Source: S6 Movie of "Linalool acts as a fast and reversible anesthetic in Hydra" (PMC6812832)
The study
The authors test linalool, a plant-derived alcohol, as a possible anaesthetic for the freshwater polyp Hydra, and examine what it does to movement, feeding, tissue surgery, live imaging and regeneration.

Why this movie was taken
It is part of the tests of whether calcium imaging can be used in linalool-treated animals. The animal is a transgenic Hydra vulgaris expressing the calcium sensor GCaMP6s in endoderm (epithelial) cells; the grey signal is GCaMP fluorescence, brighter when calcium rises. A polyp starved for 4-5 days was kept in 1 mM linalool for 10 min and decapitated, and the head (hypostome and ring of tentacles) was mounted in a tunnel slide. Reduced glutathione (2 mM, in 1 mM linalool), a chemical used to trigger the feeding reaction, was flushed in; the exact moment is not stated. Single panel, 10x objective, 80 ms exposure. The printed clock runs from 0 to 117.26 s over 144 frames, about 0.8 s apart (the methods say 400 ms). Scale bar 100 µm.

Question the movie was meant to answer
In linalool, does the head respond to glutathione in shape or in epithelial calcium signal, and if so when and where?

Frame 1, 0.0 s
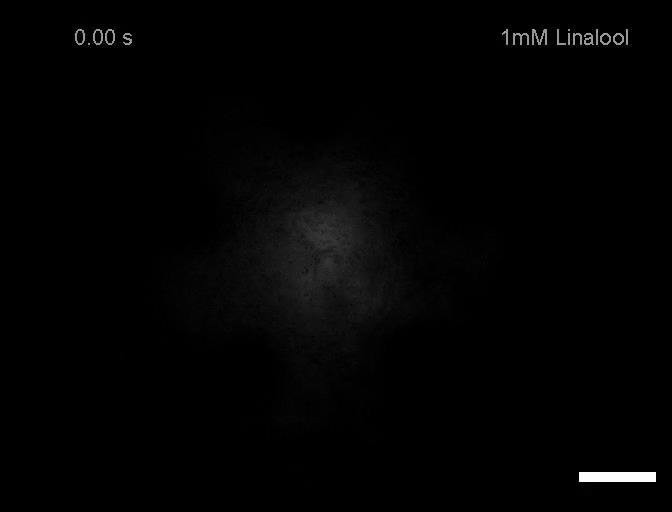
The isolated Hydra head is a dome, the hypostome, ringed by hollow tentacles, with both layers built of epithelial cells that are also muscle. Ectodermal cells carry contractile myonemes running radially toward the mouth, while endodermal cells, the ones expressing GCaMP6s here, carry myonemes that encircle it. From other work, the mouth is sealed by cell junctions between meals, and glutathione leaking from wounded prey makes the tentacles writhe and curl inward and the mouth open, as radial myonemes pull and cells stretch. Calcium rises accompany excitation and contraction, so the sensor can report endodermal activation but not ectodermal activity directly. The experiment asks whether this chemosensory-to-muscle pathway still works under linalool.

At the start the endoderm looks quiet: GCaMP signal is very low across the head, and the tentacle bases extend from it as faint, broad stubs. The signal is strongest near the centre of the hypostome, in a patch with a smaller spot beside it, probably around the mouth. That could mean higher resting calcium, but thicker tissue or more sensor there would look the same. No gaping mouth is evident. One frame cannot show whether the head is immobile, or whether glutathione has arrived.

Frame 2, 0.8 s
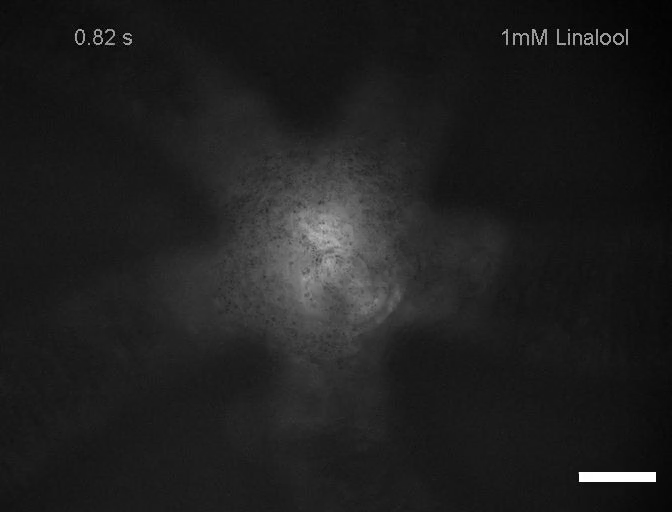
The head holds its shape over this first 0.8 s, and nothing here shows that its endoderm has been activated. GCaMP signal is several times higher everywhere, but the empty medium brightens along with the tissue, so the first frame was most likely underexposed as illumination came on. A head-wide calcium rise could be this fast, since epithelial cells are electrically coupled through gap junctions, but it would not light the surroundings this way, although a small rise could be hidden in the step.

The earlier "quiet" reading therefore needs correcting: the very low signal at 0 s said little about calcium, and this frame is the better baseline. The central patch and its neighbouring spot keep their places, with no open mouth between them. The crescent on one flank of the hypostome, faintly present before, is probably a fold of the body wall seen edge-on. The tentacle bases have not shifted clearly, so no feeding response is evident yet.

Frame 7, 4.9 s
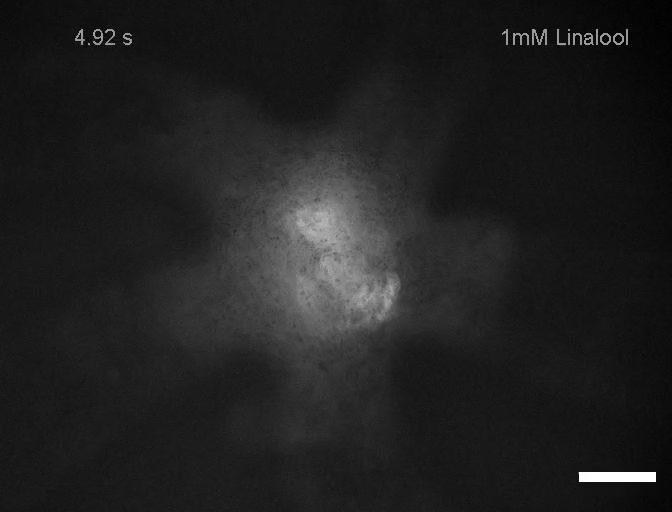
The endoderm on one flank of the hypostome is changing locally while most of the head stays still. From about 1.6 s the thin crescent there fills out, and by 3.3-4.1 s it is a brighter lobe, several tens of micrometres across, crossed by finger-like ridges. Neighbouring tissue and the tentacle bases barely change over those seconds, so this is not another illumination step. Either calcium is rising in a small group of endodermal cells, or the wall is buckling there and stacking more sensor-bearing tissue in the light path. Probably both, since contraction would pleat the sheet. My earlier "fold seen edge-on" was too static.

Between 4.1 and 4.9 s the head moves as a whole for the first time: its outline spreads by about 4%, with several notches between tentacles moving outward by roughly 10 µm, and the central patch becomes rounder. The dark specks across the dome blur at the same time, so the head has probably flattened, tilted or moved in depth, by its own muscle or by fluid flow. No open mouth or tentacle curling is evident, and a link to glutathione remains unproven.

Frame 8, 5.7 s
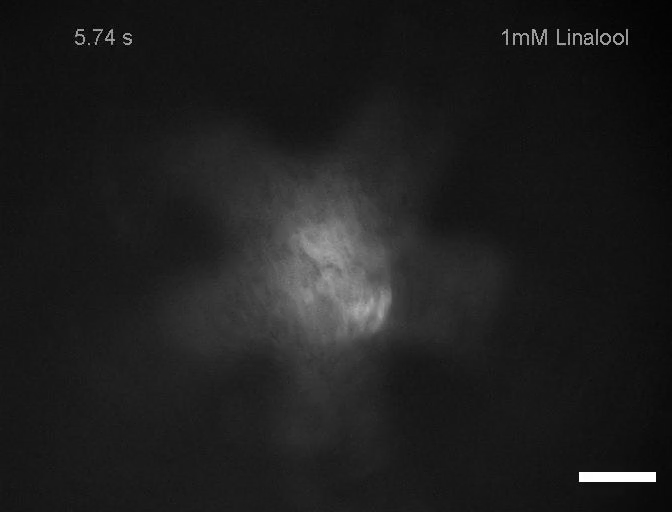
The whole head is displaced abruptly, the largest movement so far, and the cause could be muscle or flow. The central patch, the ridged lobe and most tentacle notches all shift the same general way, by about 18 µm on average, so most of this is movement of the head as one piece. On top of it the head narrows by about 7%, and the patch and lobe come some 15% closer. Having just spread by about 4%, the head is making an out-and-in movement, as a push from the arriving flush would produce; a brief twitch of the epithelial muscle is also possible, and a change of tilt could foreshorten the parts. It is therefore not yet evidence that muscle shortens in linalool.

Endodermal calcium does not clearly rise with it: GCaMP signal falls by about a tenth over most of the dome, and the lobe stays bright without spreading. Because the surface specks smear away at the same time, a focus change or motion could cause the dimming and hide a modest rise. A narrow dark crease lies between the patch and its neighbouring spot, probably a fold rather than an open mouth. This is not yet a feeding response.

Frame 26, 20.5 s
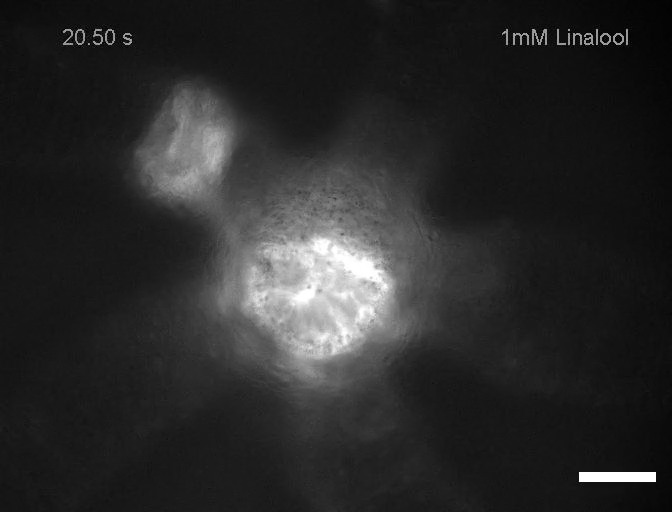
The head is now actively changing shape and its hypostomal endoderm is probably activated, the strongest sign yet of a response in linalool. From 8 to 13 s the hypostome resolves into a disc of bright radiating ridges that meet in a star, probably endodermal folds around the mouth. The specks of the dome surface vanish over the centre just as the ridges appear, so a deeper level of the tissue has come into view. The earlier ridged lobe becomes part of the disc's rim, so it was probably an early view of this ring rather than an isolated buckle. GCaMP signal climbs from the moment the disc appears and keeps rising gradually to 20.5 s, most at the centre and one rim, while the medium stays dark and most tentacle bases brighten only slightly. That favours local calcium rise, although refocusing and folding contribute, especially at the start.

By 18 s the disc has a sharp edge against dimmer, speckled tissue. The lip may be starting to retract and uncover endoderm, or the dome may be tilting and bulging; no open mouth is evident.

One tentacle enters focus as a small spot at 6.6 s and widens into an oval, probably by bending toward the objective and shortening. The others do not visibly curl, so this resembles a partial feeding reaction, with glutathione's role unproven.

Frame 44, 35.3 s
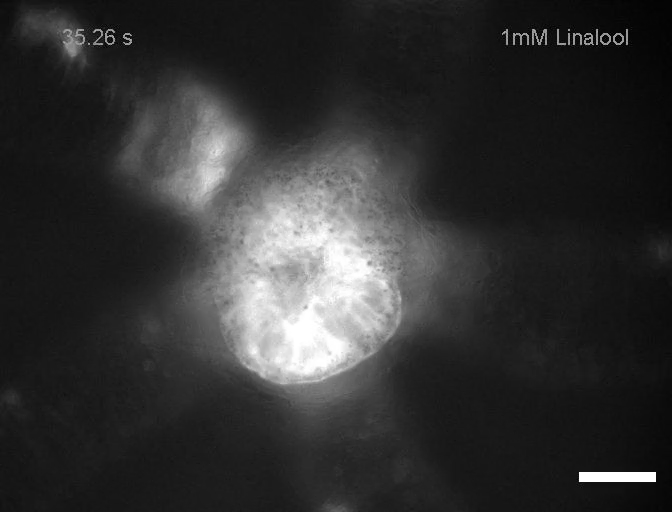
The hypostome is spreading and its endoderm probably reaches its strongest activation so far, as expected of a feeding response under way in linalool. Its bright ridged disc widens from about 190 to 240 µm, slowly at first and fastest after 32.8 s, and gains a smooth, thin rim from 25 s, probably a lip or bulging wall seen in profile. At the centre GCaMP signal peaks at about 32-33 s and is already falling by 35.3 s, while it is still rising at the rim and in the speckled tissue beside the disc; the medium stays dark. That fits calcium spreading outward between coupled endodermal cells as the centre passes its peak, but tissue rising into focus could add to it.

The ridges still converge on a tiny dark spot, probably the closed mouth. The grey sector beside it now stands out as a hollow, which accounts for part of the central dimming, but it is not clearly an opening.

The first tentacle broadens further, and bright fragments appear farther out along its line and, faintly, in other tentacle directions. Several tentacles are probably lifting or curling into focus, so the response now looks less confined to one tentacle than I noted.

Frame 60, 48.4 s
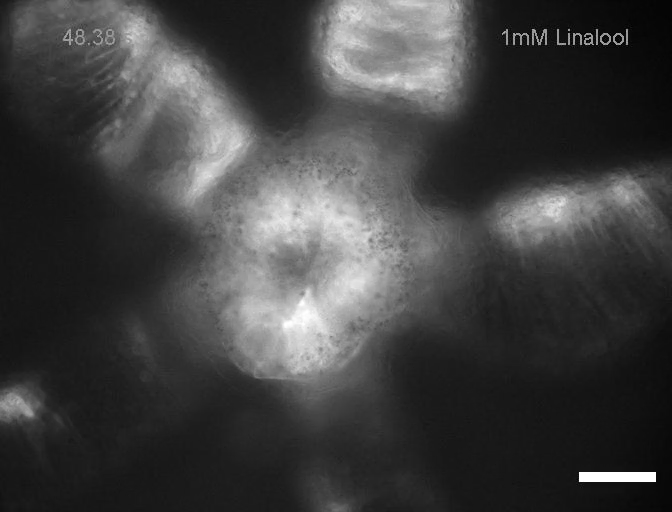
The tentacles now take over the response: several lift or curl toward the head and probably shorten, as in the feeding reaction, so tentacle muscle still works in linalool. After 37.7 s two more enter focus, one as a blunt, hollow end and the other first as a bright streak along one edge with faint cross-wise pleats. The blunt end advances about 150 µm toward the hypostome, fastest before about 44 s, while the first tentacle shows cross-wise ridges, probably pleats from shortening. The specks on the hypostome stay sharp, so refocusing alone is unlikely. Recruitment is staggered: the two remaining tentacles are mostly out of focus, one showing only a bright fragment. Their added brightness cannot be separated from tissue coming into focus.

Hypostomal endoderm instead dims, leaving a bright wedge at the mouth-side ridges. Calcium is probably falling from its peak, although unfolding or tilting could thin the tissue in view. Much of the disc's sharp rim disappears as speckled tissue replaces it, so the earlier widening was probably at least partly bulging or tilt rather than lip retraction. The central hollow is darker and better outlined, but could still be a dimple rather than an opening mouth.

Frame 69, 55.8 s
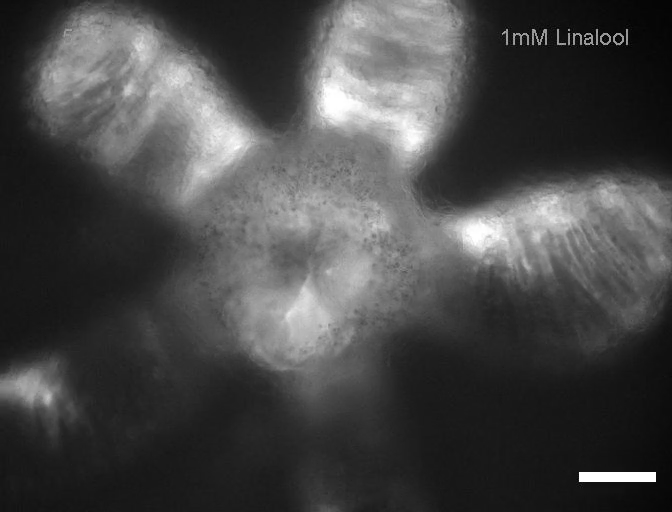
Activity is shifting from the hypostome into the tentacle bases, where endodermal calcium probably rises as the tentacles contract in linalool. Where two tentacles join the head, GCaMP signal climbs from about 52 s and steeply after 54 s, while the hypostome dims, including its wedge of mouth-side ridges. These opposite changes, with the hypostomal specks still sharp, rule out a simple illumination change. Pleated, thickened tissue at the bases could still supply part of the gain.

The tentacles also bend or shorten further. The first tentacle's outer part comes into focus as a rounded end, another's outline begins to curve in at its outer side, and cross-wise ridges sharpen, probably endoderm pleated by longitudinal ectodermal muscle. The blunt end I described as advancing now looks continuous with the head, so it was probably proximal tentacle coming into view rather than a tip reaching the mouth.

The hypostome's bulging edge recedes slightly and its central hollow does not widen, so tentacle contraction proceeds without evident mouth opening.

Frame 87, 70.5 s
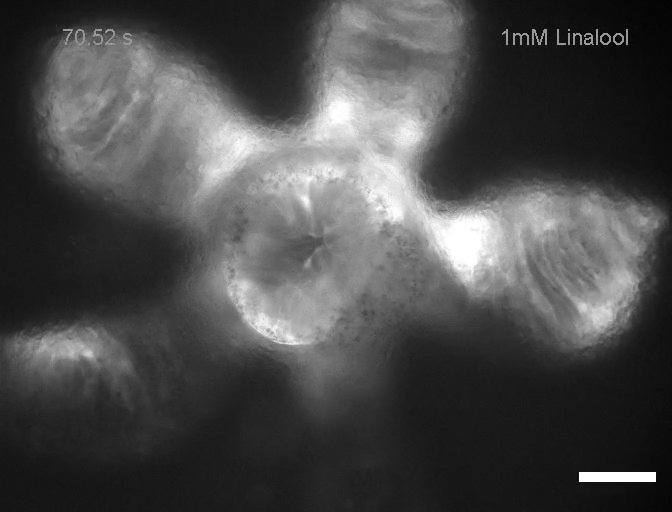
The mouth is probably beginning to open in linalool, now that the tentacles are already contracting. The bright wedge beside the mouth fades by about 63 s, so it was probably a transient fold. From 65.6 s a dark point forms where the ridges meet, and by 70.5 s it is an irregular star tens of micrometres across, with new bright ridges beside it. Meanwhile the speckled tissue leaves much of the central disc and gathers into a narrow band along part of its rim, as expected if radial ectodermal myonemes pull the lip back. A deepening pit, or the head tilting face-on, could look similar, and no wide gape is visible.

GCaMP signal climbs steadily along the head margin between two tentacle bases, and the brightest base enlarges, while the medium stays dark. Endodermal calcium is probably spreading from the bases into the head through coupled cells, although bunched tissue and glare from the bases may add signal. The lip rim beside the bases brightens from about 62 s, and from about 65 s so does the opposite flank of the rim, far from any bright base. That far side is probably activated separately, or its wall is folding or coming into focus. Another tentacle comes further into view.

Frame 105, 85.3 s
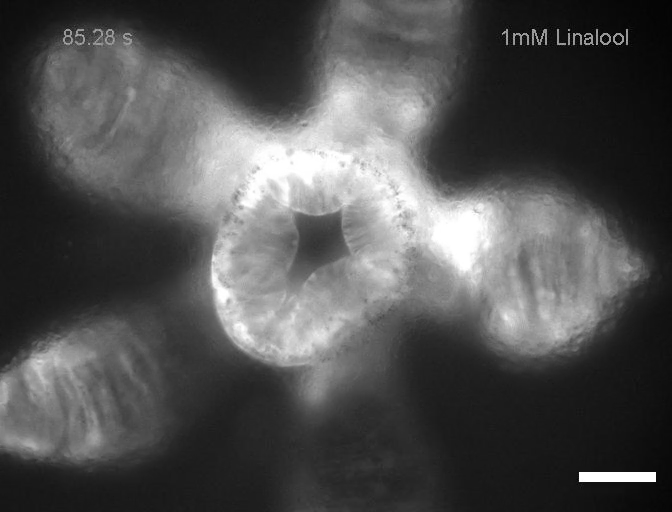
The mouth is now open in linalool, which settles my doubt about a pit or tilt. The star becomes a small dark gap by 75.4 s, a clear four-cornered opening by 77.9 s, then widens more slowly to about 70 µm across. Convex endodermal lobes with smooth, sharp edges border it, their corners probably slits between folds. Speckled tissue now rings the widened lip as a narrow band, as expected if radial ectodermal myonemes pull the lip outward. In other work, the mouth opens by cell stretching rather than rearrangement.

GCaMP signal rises around the lip, most beside the tentacle bases, and levels off by about 81 s, so most of the rise comes before or as the gap parts rather than while it widens. Endodermal calcium is probably rising there, although the circular myonemes of these cells should oppose opening; retracted, thickened tissue may add signal. The distal parts of two tentacles dim. The tentacle with the brightest base draws its outer end in by some 20 µm, probably shortening. Part of the step at 75.4-77.9 s is probably refocusing or lifting, since one tentacle suddenly appears then and another's pleats sharpen. Tentacle bending followed by gaping strongly resembles a feeding response, but the flush time remains unknown.

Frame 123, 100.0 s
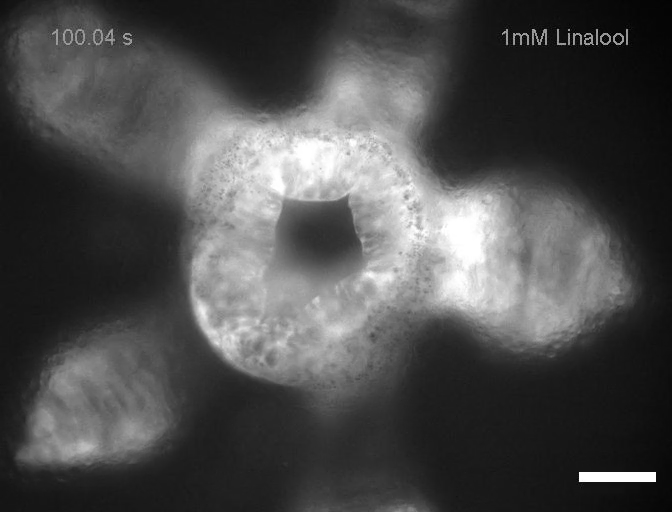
The mouth keeps opening, fastest between about 91 and 98 s and more slowly by 100 s, so linalool does not prevent sustained gaping. The gap widens from about 70 to 105-115 µm between the lip edges, its corners spread apart, and the hypostome's outline expands too. Radial ectodermal myonemes probably keep pulling the lip outward while cells stretch. Hazy tissue inside the gap is probably deeper endoderm lining the cavity. Speckled tissue now forms a broader band around the lip, so the narrow band I described was not a settled retracted state; tilt or deeper focus may contribute.

Endodermal GCaMP signal loses its brightest patches at the lip, but its average there holds steady and even rises slightly at the inner edge. The bright tentacle base becomes more diffuse and extends along the proximal tentacle without a clear net loss. Calcium is probably being sustained or redistributed rather than subsiding. The fastest widening therefore coincides with neither a marked rise nor a fall in endodermal signal.

One pleated tentacle draws its outer end toward the head, probably shortening, while another shifts outward and blurs, so the tentacles remain uncoordinated.

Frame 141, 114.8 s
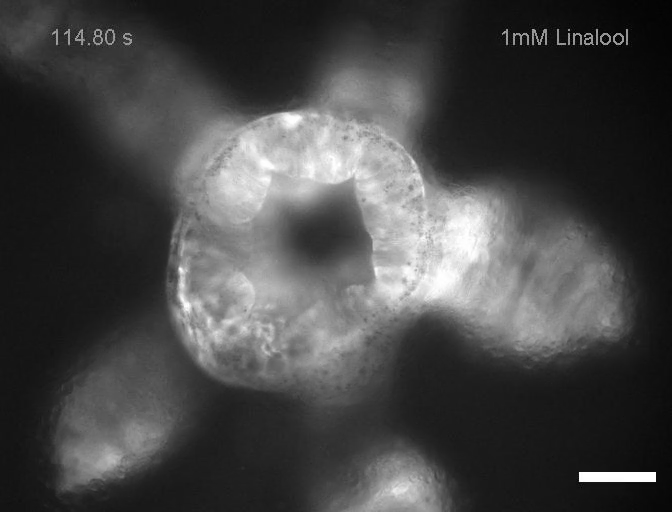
The mouth keeps gaping while endodermal calcium probably declines a little, so holding it open in linalool seems not to need a continuing calcium rise in these cells. Opening is now slow and changes form: the lip edges spread to about 150 µm apart, mostly on one side, but the dark lumen between them stays near 95 µm across from about 101 s, because hazy tissue, probably the deeper gastric lining, fills the rest. The lip now looks like a thick collar: tall endodermal folds, two of them rounded into lobes, lie inside a thin rim. Speckled tissue is squeezed toward that rim along much of the collar, consistent with continued retraction, though a deeper focal plane would also show the wall in section. From about 110 s one flank shows a double outline, probably unlabelled ectoderm outside the endoderm.

GCaMP signal falls along the lip by less than a tenth after about 102 s and, modestly, at the brightest tentacle base. Sharp lip edges argue against blur alone there, although stretching could thin the tissue.

One tentacle's outer end moves some 60 µm while its pleats soften, another fades out of focus, and another's blunt, bright part enters view, so tentacle movement continues unsynchronised.

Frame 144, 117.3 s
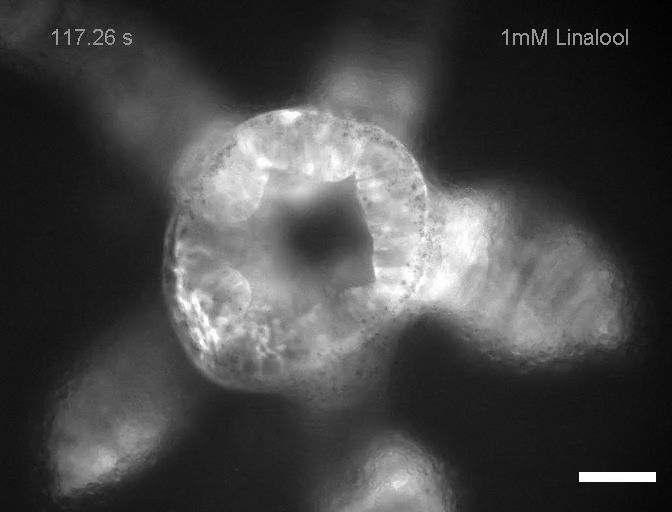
The mouth stays wide open to the end of the movie, with no sign of closing, and the lip is still spreading slowly. Its lobes and outer wall on one flank move outward by roughly 5 µm, while the opposite lip edge hardly shifts, so retraction is probably still lopsided and near its earlier pace.

Endoderm just inside the unlabelled outer layer on that flank sharpens into bright parallel streaks from about 115.6 s. Because neighbouring endoderm does not brighten and the streaks gain contrast as the wall shifts, folds sliding into focus are more likely than a local calcium rise, though a small one is possible. The brightest tentacle base hardly changes, and two other tentacles creep by several micrometres.

Overall, the head in linalool bends its tentacles, shows probable endodermal calcium rises and then gapes. Without the flush time or a glutathione-free control, this sequence cannot prove glutathione triggered it.

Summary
The Hydra head is a two-layered muscular sheet. Radial ectodermal myonemes can pull the lip outward, while the endoderm, which carries GCaMP6s here, has circular ones that should oppose opening. Early on the head is mostly still, apart from a ridged lobe that fills out on one flank from about 1.6 s. At 4.9-5.7 s the whole head spreads by about 4%, then shifts some 18 µm and narrows by about 7%, as a push from flow or a brief twitch would do. From 8 to 33 s the hypostome resolves into a ridged disc and its GCaMP signal climbs, probably from a calcium rise plus refocusing, and then fades. Tentacles lift, bend and probably shorten out of step, most clearly from about 38 s. Signal rises at two tentacle bases and the head margin between them from about 52 s, then around the lip from 62-65 s. A dark star forms at the mouth from 65.6 s and is a clear opening by 77.9 s. It is about 70 µm across at 85.3 s, widens fastest between 91 and 98 s, and reaches about 105-115 µm at 100 s. Later the lip edges still creep apart to about 150 µm, but the dark lumen stays near 95 µm. Lip signal holds through the fastest widening and falls by less than a tenth after about 102 s. The mouth is still open at 117.3 s.

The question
Partly answered. The head clearly changes shape in linalool: tentacles bend and probably shorten (48.4 s), then the mouth opens (77.9-85.3 s) and stays wide open (117.3 s). Endodermal GCaMP signal also rises, first in the hypostome (about 8-33 s), then at tentacle bases and the head margin (from about 52 s) and around the lip (62-81 s). These are probably calcium rises, because the medium stays dark and regions change in opposite directions, but folding and focus also contribute. The step at 0-0.8 s is illumination. Without the flush time or a glutathione-free control, the movie gives neither response latency nor proof that glutathione was the trigger; mechanical push from the flush or the imaging light could also contribute. In the study's S5 movie, another head flushed with glutathione in linalool keeps its mouth closed, but that recording lasts only 15 s, and here opening took over a minute of recording.

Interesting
1. Lip GCaMP signal climbs before and as the mouth parts (62-81 s), is level while the gap widens fastest (91-98 s), and declines slightly once widening has slowed (after about 102 s). Endodermal calcium may accompany opening without strong circular contraction, or radial ectoderm may overpower it; retracted, thickened and later stretched tissue could mimic the signal. Confidence is moderate for the order, low for the cause. Test: endodermal GCaMP with a calcium-insensitive red reference, and ectodermal GCaMP in separate animals.

2. The mouth opens as a four-cornered gap between endodermal lobes, then widens lopsidedly. Pre-existing folds may set where it parts, or uneven ectodermal pull or tilt may shape it. Confidence is high for the shape, low for the cause. Test: label membranes and junctions, image in three dimensions, and see whether repeated openings in one head reuse the same corners.

3. Tentacles move out of step, and one base becomes much brighter than the others. Each tentacle may be excited locally, or linalool may weaken coordination: in the study's S8 movie, pinching in linalool lights up only tissue near the pinched sites, whereas an untreated animal brightens along the whole body. Uneven glutathione arrival or focus could mimic this. Confidence is moderate for asynchrony, low for the cause. Test: uniform glutathione delivery with a tracer dye, with and without linalool, imaging all tentacles volumetrically.

